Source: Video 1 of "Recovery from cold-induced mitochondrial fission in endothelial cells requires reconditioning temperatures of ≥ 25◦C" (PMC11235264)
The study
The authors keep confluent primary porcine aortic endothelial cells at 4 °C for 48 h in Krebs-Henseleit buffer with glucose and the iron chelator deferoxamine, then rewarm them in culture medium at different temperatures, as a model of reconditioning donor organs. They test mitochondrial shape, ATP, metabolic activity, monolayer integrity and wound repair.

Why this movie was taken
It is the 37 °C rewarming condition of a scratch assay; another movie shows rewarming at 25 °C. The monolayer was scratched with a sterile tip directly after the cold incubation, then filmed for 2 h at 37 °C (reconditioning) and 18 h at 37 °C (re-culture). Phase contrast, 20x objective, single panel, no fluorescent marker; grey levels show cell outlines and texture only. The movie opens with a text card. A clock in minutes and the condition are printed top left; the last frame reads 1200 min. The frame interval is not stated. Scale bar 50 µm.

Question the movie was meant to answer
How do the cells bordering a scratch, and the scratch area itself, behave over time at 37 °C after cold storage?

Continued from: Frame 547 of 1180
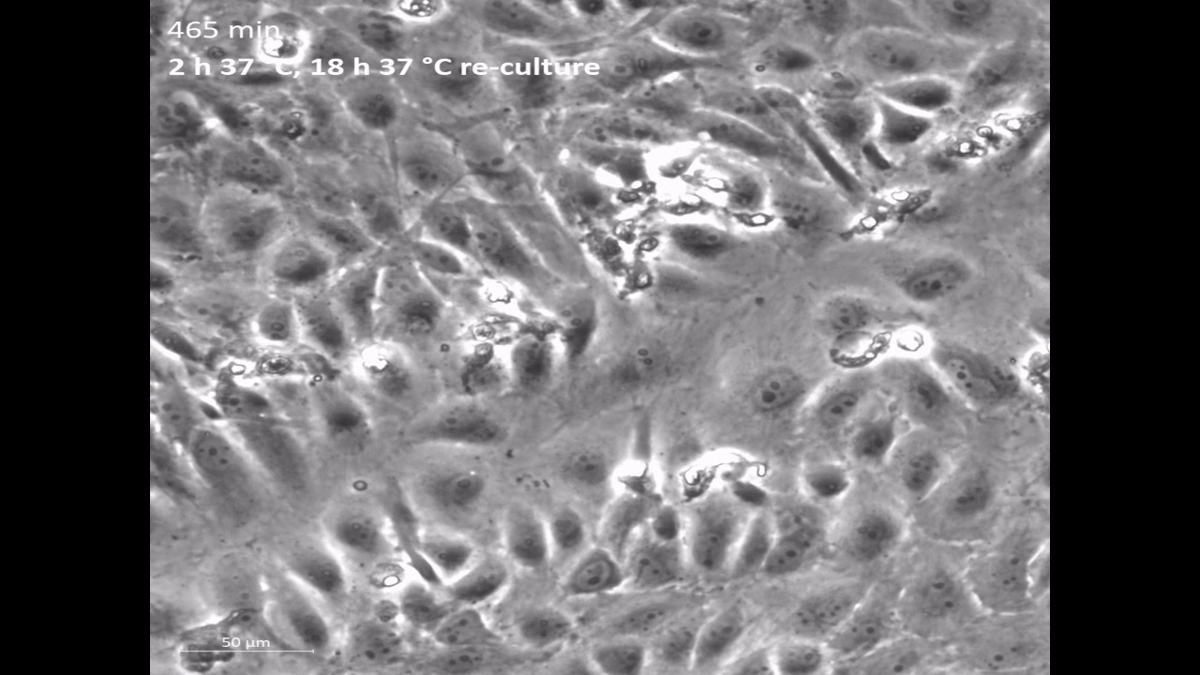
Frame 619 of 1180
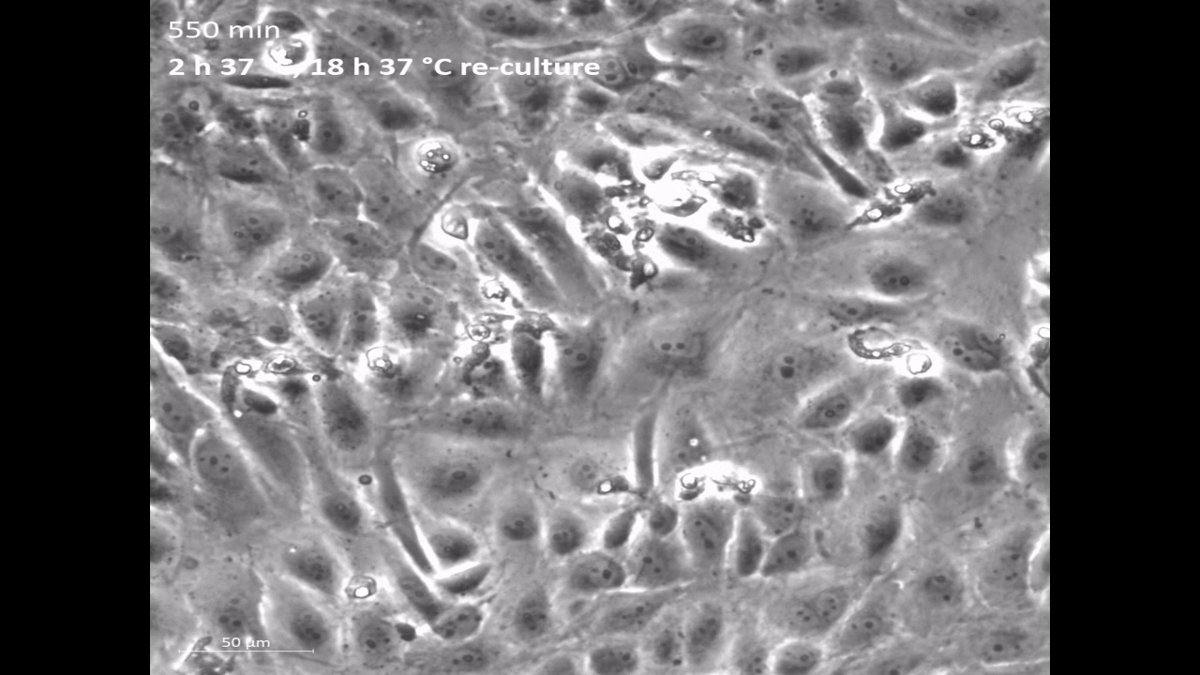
The repaired sheet is filling in its thin middle, while a few cells behind the upper border still fail. No bare strip reopens. One cell on the upper side slides past the remnants, its nucleus moving roughly 10-15 µm into the former wound as its body broadens. Nearby, a nucleus with two nucleoli drifts a similar distance and becomes clearer, and others move 10-15 µm along or across the centre. Contact has therefore damped directed crawling without stopping movement; cells are probably redistributing toward low density. I see no division, so no sign that proliferation supplies this infill.

Behind the upper border, one cell rounds by 480 min and stays filled with refractile vesicles, suggesting injury or death. A neighbour contracts from about 505 min into a refractile teardrop, possibly detaching. Most of the radiating processes have disappeared, so local tension has probably relaxed or shifted.

At the lower border, a straight process beside the debris lengthens and broadens, so calling that strand purely passive may be wrong.

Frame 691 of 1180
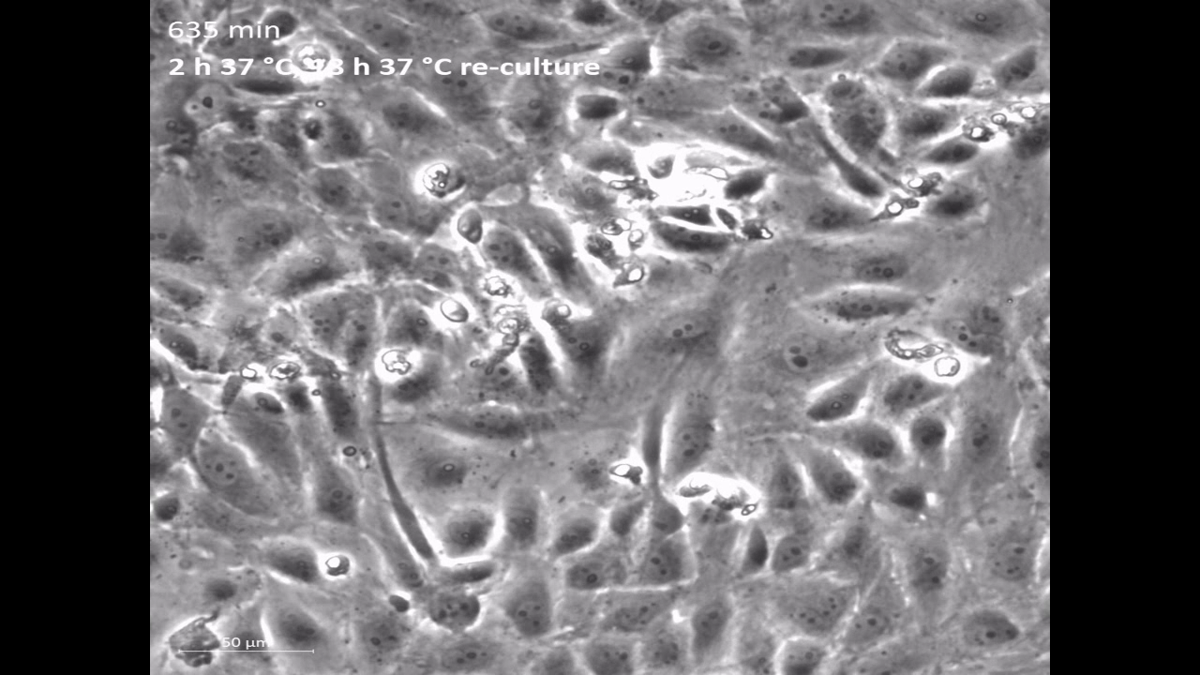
The cover is holding while its cells reshape under tension and two of them divide, with no bare strip reopening. In the sparse middle, the broad cell with two nucleoli narrows from about 575 min into an oblique band, although its nucleus moves only a few µm. Faint parallel streaks run along it, perhaps stress fibres or folds made by neighbours pulling across the thin area. A slender cell nearby draws its process out by roughly 20-30 µm, and a cell beside the debris-associated process becomes denser and more elongated. Infill has therefore slowed in favour of stretching and local alignment.

In the lower sheet, a broad cell forms a dark chromosome plate at about 590 min, two separating bars some 15 µm apart at 605 min and two compact daughters by 620 min. A second cell, on the lower side of the former wound, loses its nucleoli by about 585-600 min, shows a dark plate at 605-610 min and becomes two bodies by 620-625 min. Bright blebs appear around both only as they split, which fits cytokinesis rather than death. Proliferation is thus beginning to add cells within the repaired area as well as behind it.

Behind the upper border, the refractile teardrop darkens but stays in place, so detachment was not confirmed; a new rounded, refractile body appears nearby. Debris in the wound shifts about 10 µm, probably carried by living cells.

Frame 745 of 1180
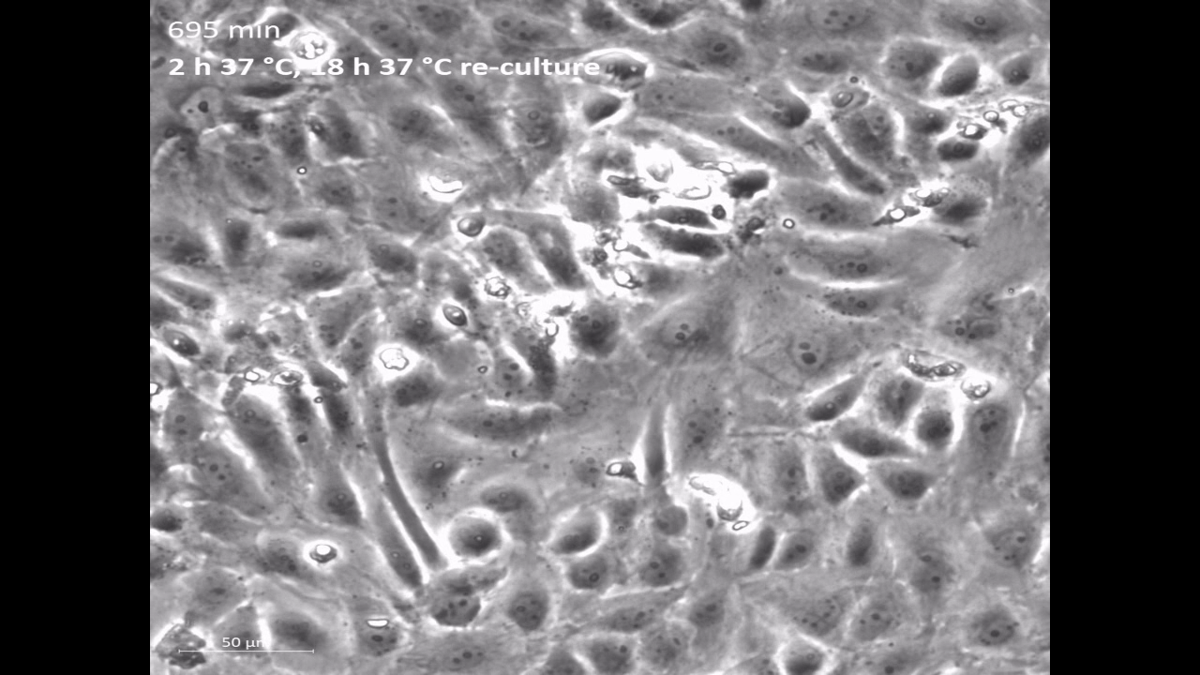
The sheet shows another division, so some cells have recovered enough to complete mitosis while the cover holds. In the upper sheet, behind the remnants, a broad cell gathers its chromosomes into a dark plate at about 660-670 min. By 675 min this has become two parallel bars, as in anaphase, and by 695 min two compact, dark bodies lie some 25-30 µm apart, probably the daughters respreading. Unlike the earlier dividing cells it stays broad and shows few blebs, so rounding and blebbing vary between cells. Divisions now recur every few hours in both sheets, but only after migration had covered most of the gap, so proliferation adds cells without having driven the closure.

The middle remains sparse. The broad cell with two nucleoli loses its streaked, band-like shape after about 680 min while its nucleus stays in place, suggesting that local tension has eased or shifted. A lower-border cell turns across the wound axis and slides roughly 10 µm inward, continuing the slow infill.

Loss continues too: the vesicle-filled round cell behind the upper border collapses around 655 min to a bright residue, supporting death. Several lower-sheet cells become more compact without detaching.

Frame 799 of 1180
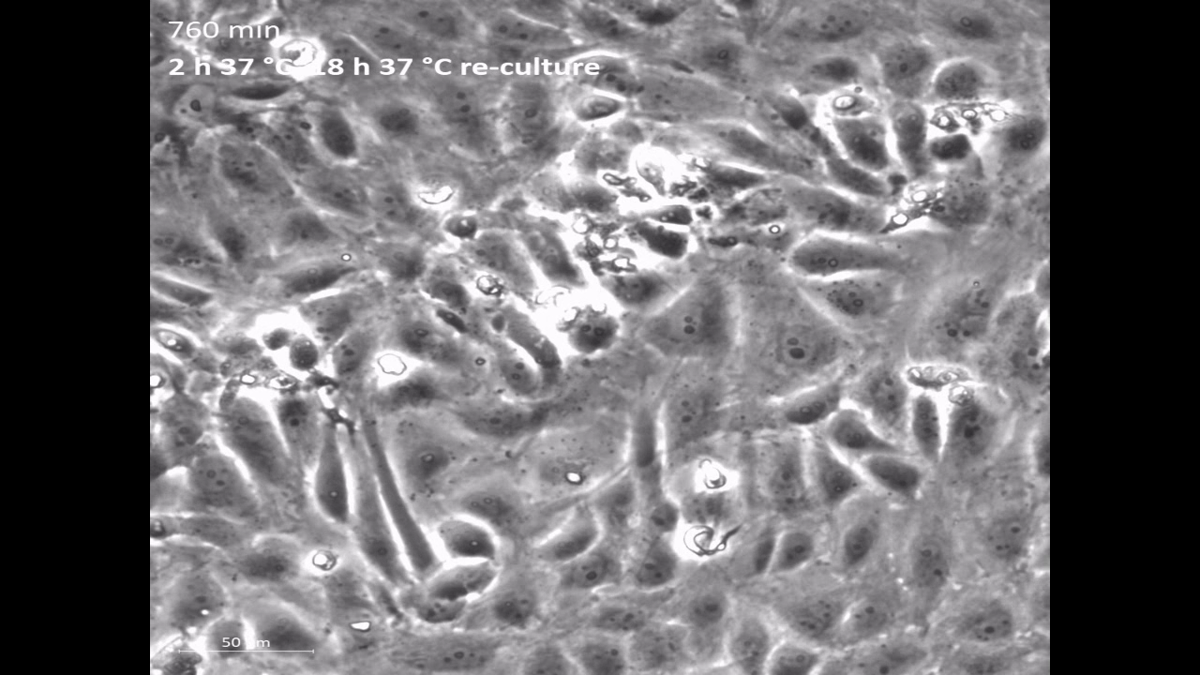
The closed sheet is holding its cover while its cells keep pulling on one another, so tension now shapes it more than migration does. The broad cell with two nucleoli spreads into a sharp-cornered triangle from about 715 min while its nucleus stays almost still, consistent with neighbours anchoring and pulling it from several sides. The middle remains sparse but no bare dish reopens.

Debris reports movement in the living layer. A small refractile body in the former wound travels roughly 15-20 µm along it, and the dead mass at the lower border separates by about 750 min into two pieces, some 25 µm apart by 760 min. Cells beneath or between them probably carried them, though the mass may also have been breaking up.

Beside the granular remnants at one end of the upper border, slender cells lying across the former wound draw together toward a dark knot from about 740 min, while cells just behind it turn compact and bright-edged. This suggests local contraction, perhaps around a failing cell; neither death nor division is established.

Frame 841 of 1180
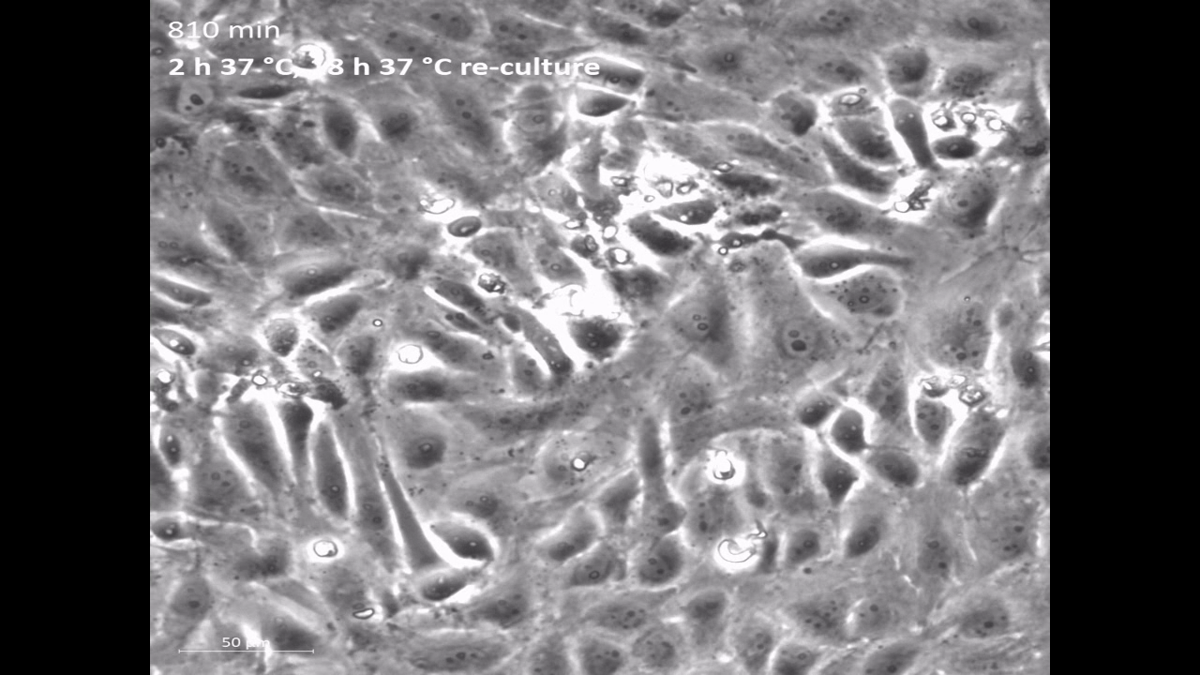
The closed sheet is still redistributing its tension, and some contractions reverse without reopening the wound. Beside the upper-border remnants, the dark knot swings back against its debris by about 780 min. A long slender cell that crossed the former wound to reach it draws its near end back by 810 min, probably after an attachment slipped or broke. A compact, bright-edged cell behind the knot flattens and shows its nucleus, so that earlier compaction need not mean a failing cell.

At the lower border, a cell holds a thin process about 25-30 µm long at 780-785 min, then loses it by 810 min, perhaps a brief probe or a retraction fibre. A broad cell by the debris there turns dark and coarsely textured at about 800 min and tightens into a bright-edged spindle by 810 min, which could be contraction or entry into mitosis.

In the middle, a broad cell gains a scalloped edge against the upper remnants, suggesting local protrusion, while nuclei barely move. The two dead pieces separate to roughly 30 µm, with a flat, nucleated cell now clear between them, strengthening the case that living cells carry them. No division is completed in this interval.

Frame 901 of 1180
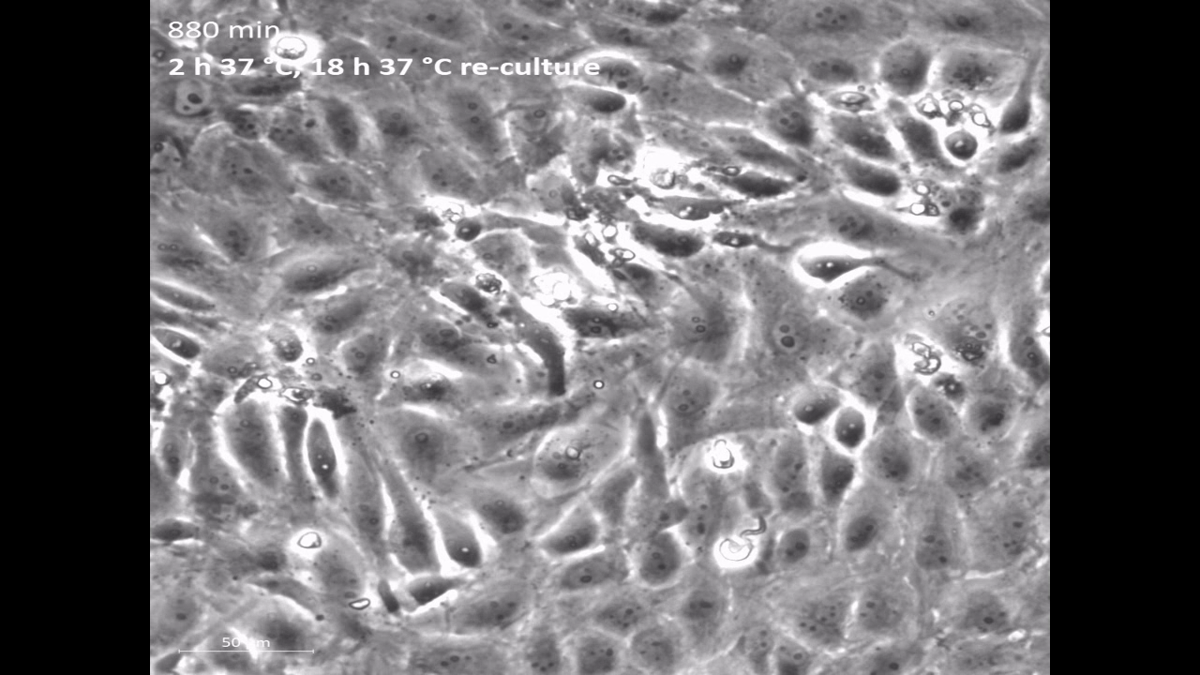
The closed sheet is relaxing several local contractions, gaining cells at the lower border and still squeezing others into the sparse middle. The long slender cell crossing the former wound loses its bright edge by about 830 min and broadens. At the lower border, the tightened spindle beside the debris probably divides: by 830 min it has given way to two dark, bright-edged bodies about 20 µm apart, which become two flatter, nucleated cells by 880 min. The tightening was therefore mitotic rounding rather than a passing contraction, although I cannot resolve a clear plate. Bright seams among the upper remnants also narrow, suggesting the cells there are spreading, though softer halos at 880 min could be partly focus.

From those remnants a dark, blunt-ended, curved cell body or process extends roughly 5-10 µm into the former wound, probably crawling through tight space between neighbours.

A round refractile body in the middle holds until 850 min, flattens at 865 min and is essentially gone by 880 min, leaving the cell next to it flat. It may have collapsed, detached or been engulfed.

The refractile teardrop behind the upper border becomes more compact and bright-edged but stays attached. No bare strip reopens.

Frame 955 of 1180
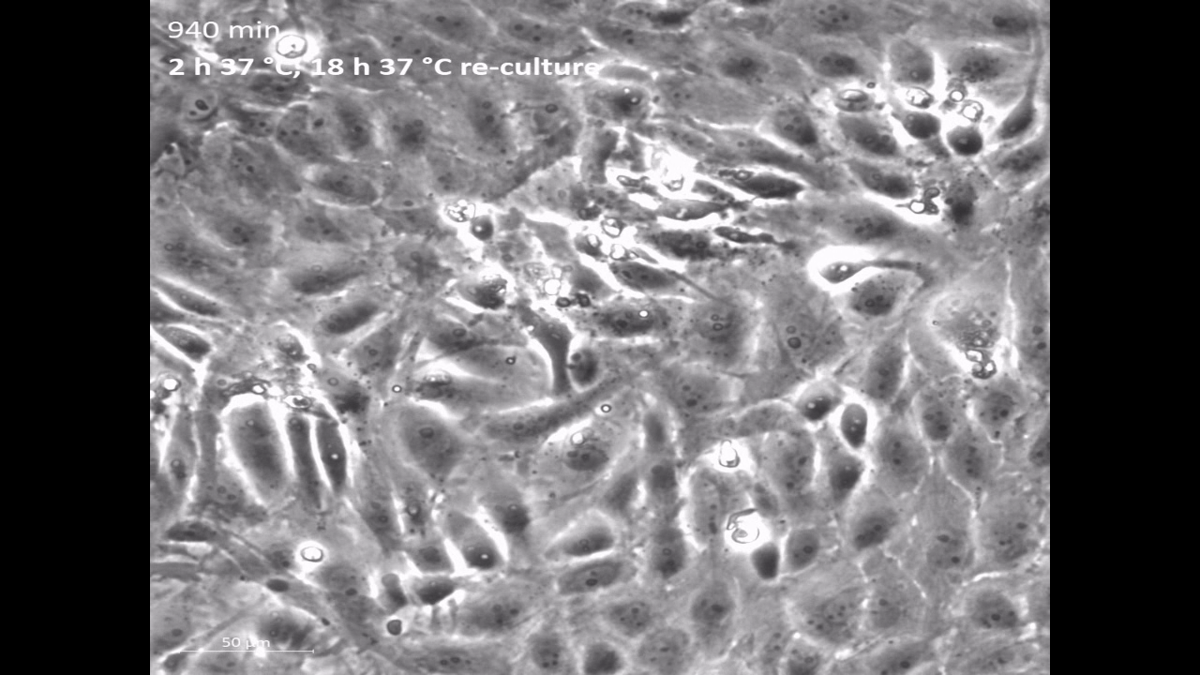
The sheet stays closed, and another cell probably divides. A slender cell at the lower border shortens and rounds between 885 and 905 min, with bright edges around a dark centre. By 920 min two smaller bodies occupy the site, ending roughly 20 µm apart. That sequence fits mitotic rounding and cytokinesis, with daughters reattaching, although I cannot resolve a chromosome plate. Like the recent division beside the debris, it adds cells at the repaired border itself.

The blunt process from the upper remnants has stopped advancing. Beside its tip a small lobe appears at about 900 min and darkens by 940 min, perhaps a side protrusion or another cell squeezing through. Across the middle, a dark lower-border process shortens as a nucleus becomes clear within it, suggesting that it is a living, retracting cell.

The two pieces of the split dead mass stay about 30 µm apart. Farther along the lower border, two other refractile remnants, about 15 µm apart at 865 min, gather against a vacuolated cell by 920 min, and that cell gains bright, angular edges by 940 min. Contraction of that cell could have gathered them; its fate is undecided.

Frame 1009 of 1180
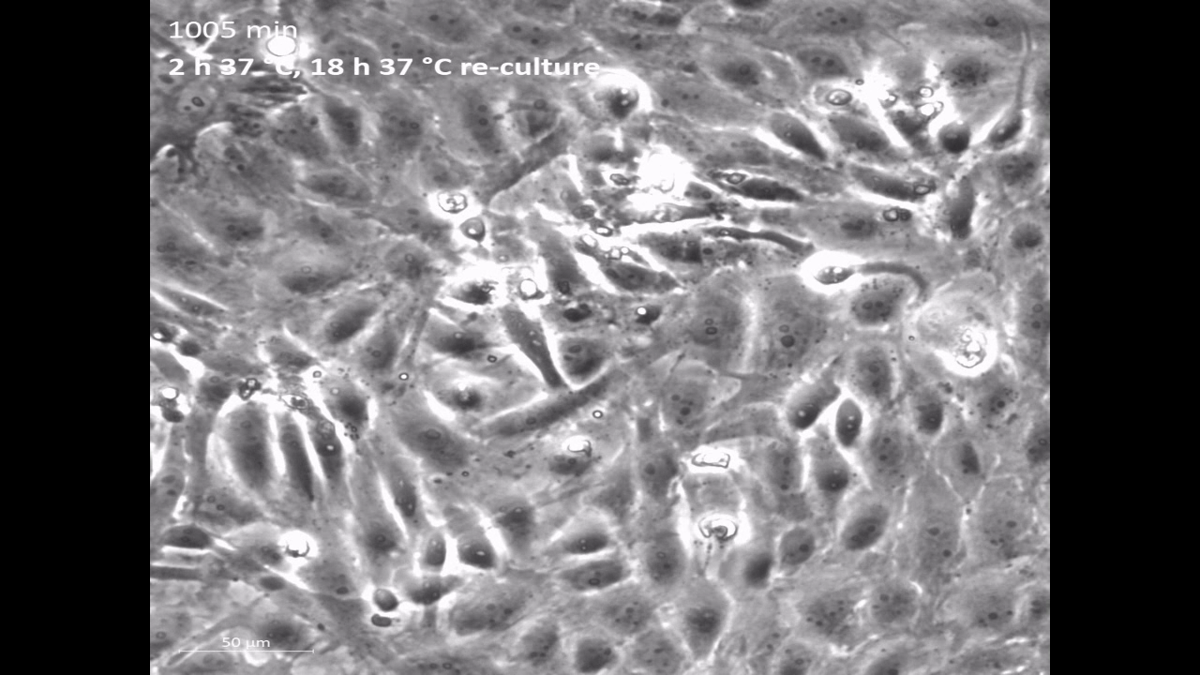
The closed sheet stays covered while new cells work into its middle and another cell probably divides. The small lobe beside the blunt process broadens into a flat cell with its own nucleus by 1005 min, so it was a separate cell squeezing through rather than a side protrusion. The process itself straightens and tapers with its tip nearly fixed on the cell below, probably under tension.

To one side, behind the upper remnants, a cell draws in and becomes intensely bright-edged at 950-970 min. By 975 min its dark centre has split into two bars, and by 985-1005 min two compact bodies lie roughly 10-15 µm apart and both persist. Rounding followed by a paired split fits division better than breakdown, although no single plate is clear. Surrounding cells leave no visible bare gap.

The vacuolated cell loses its angular edges and by 985 min becomes a round, pale disc about 25-30 µm across, with refractile pieces toward its centre. Swelling or detachment is possible; mitotic rounding is not excluded. An upper-sheet cell also rounds late in the interval, its fate still open.

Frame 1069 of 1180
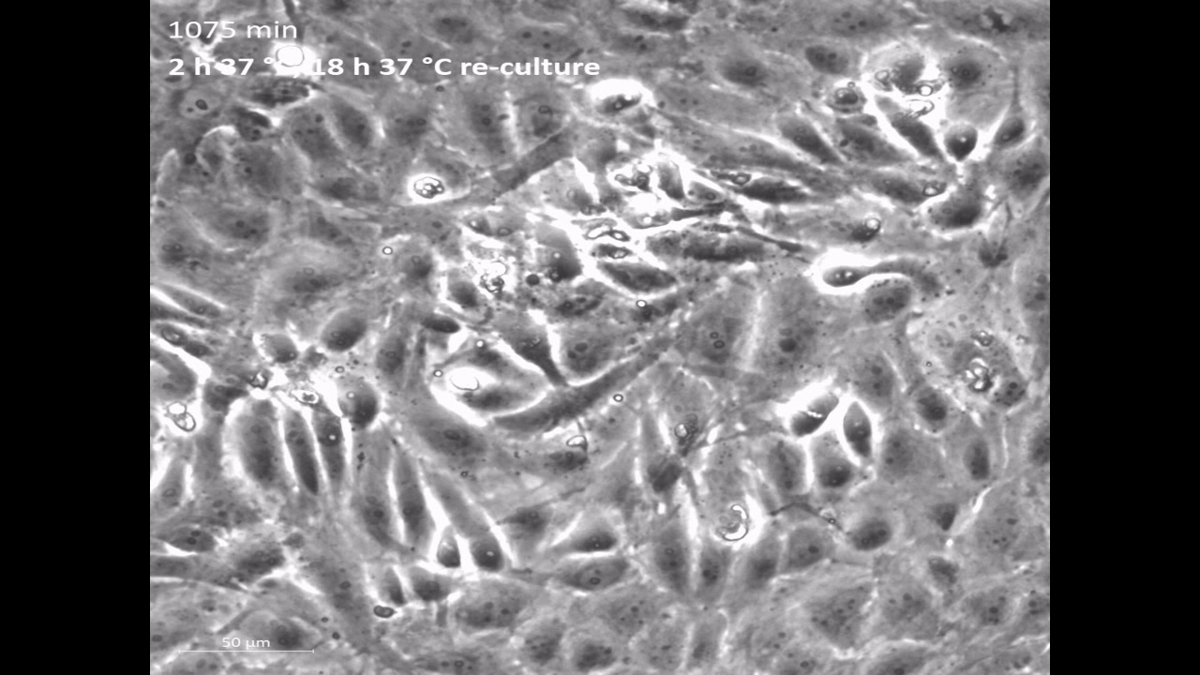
The sheet stays closed while proliferation, contraction and clearance continue, and another lower-sheet cell divides. A broad cell with nucleoli condenses its chromosomes into a dark plate by about 1045-1055 min; two bars separate near 1060 min, and by 1075 min two small bodies lie roughly 20 µm apart. A resolved plate followed by separation makes this one of the clearer mitoses, but its daughters have not yet been seen to respread.

The pale disc loses its rim between about 1020 and 1040 min, leaving refractile fragments on a flat, granular area. No daughters emerge, so swelling and collapse fit better than mitosis. The rounded upper-sheet cell starts to flatten by 1075 min without dividing.

In the middle, the curved spindle under the tapered process stretches another 15-20 µm, probably by crawling between neighbours. Beside it a cell gains a large pale, refractile body near 1055 min and brighter edges, perhaps a vacuole or bleb with contraction. Much of the bright mass among the upper remnants disperses late, exposing cells, though a focus change may contribute.

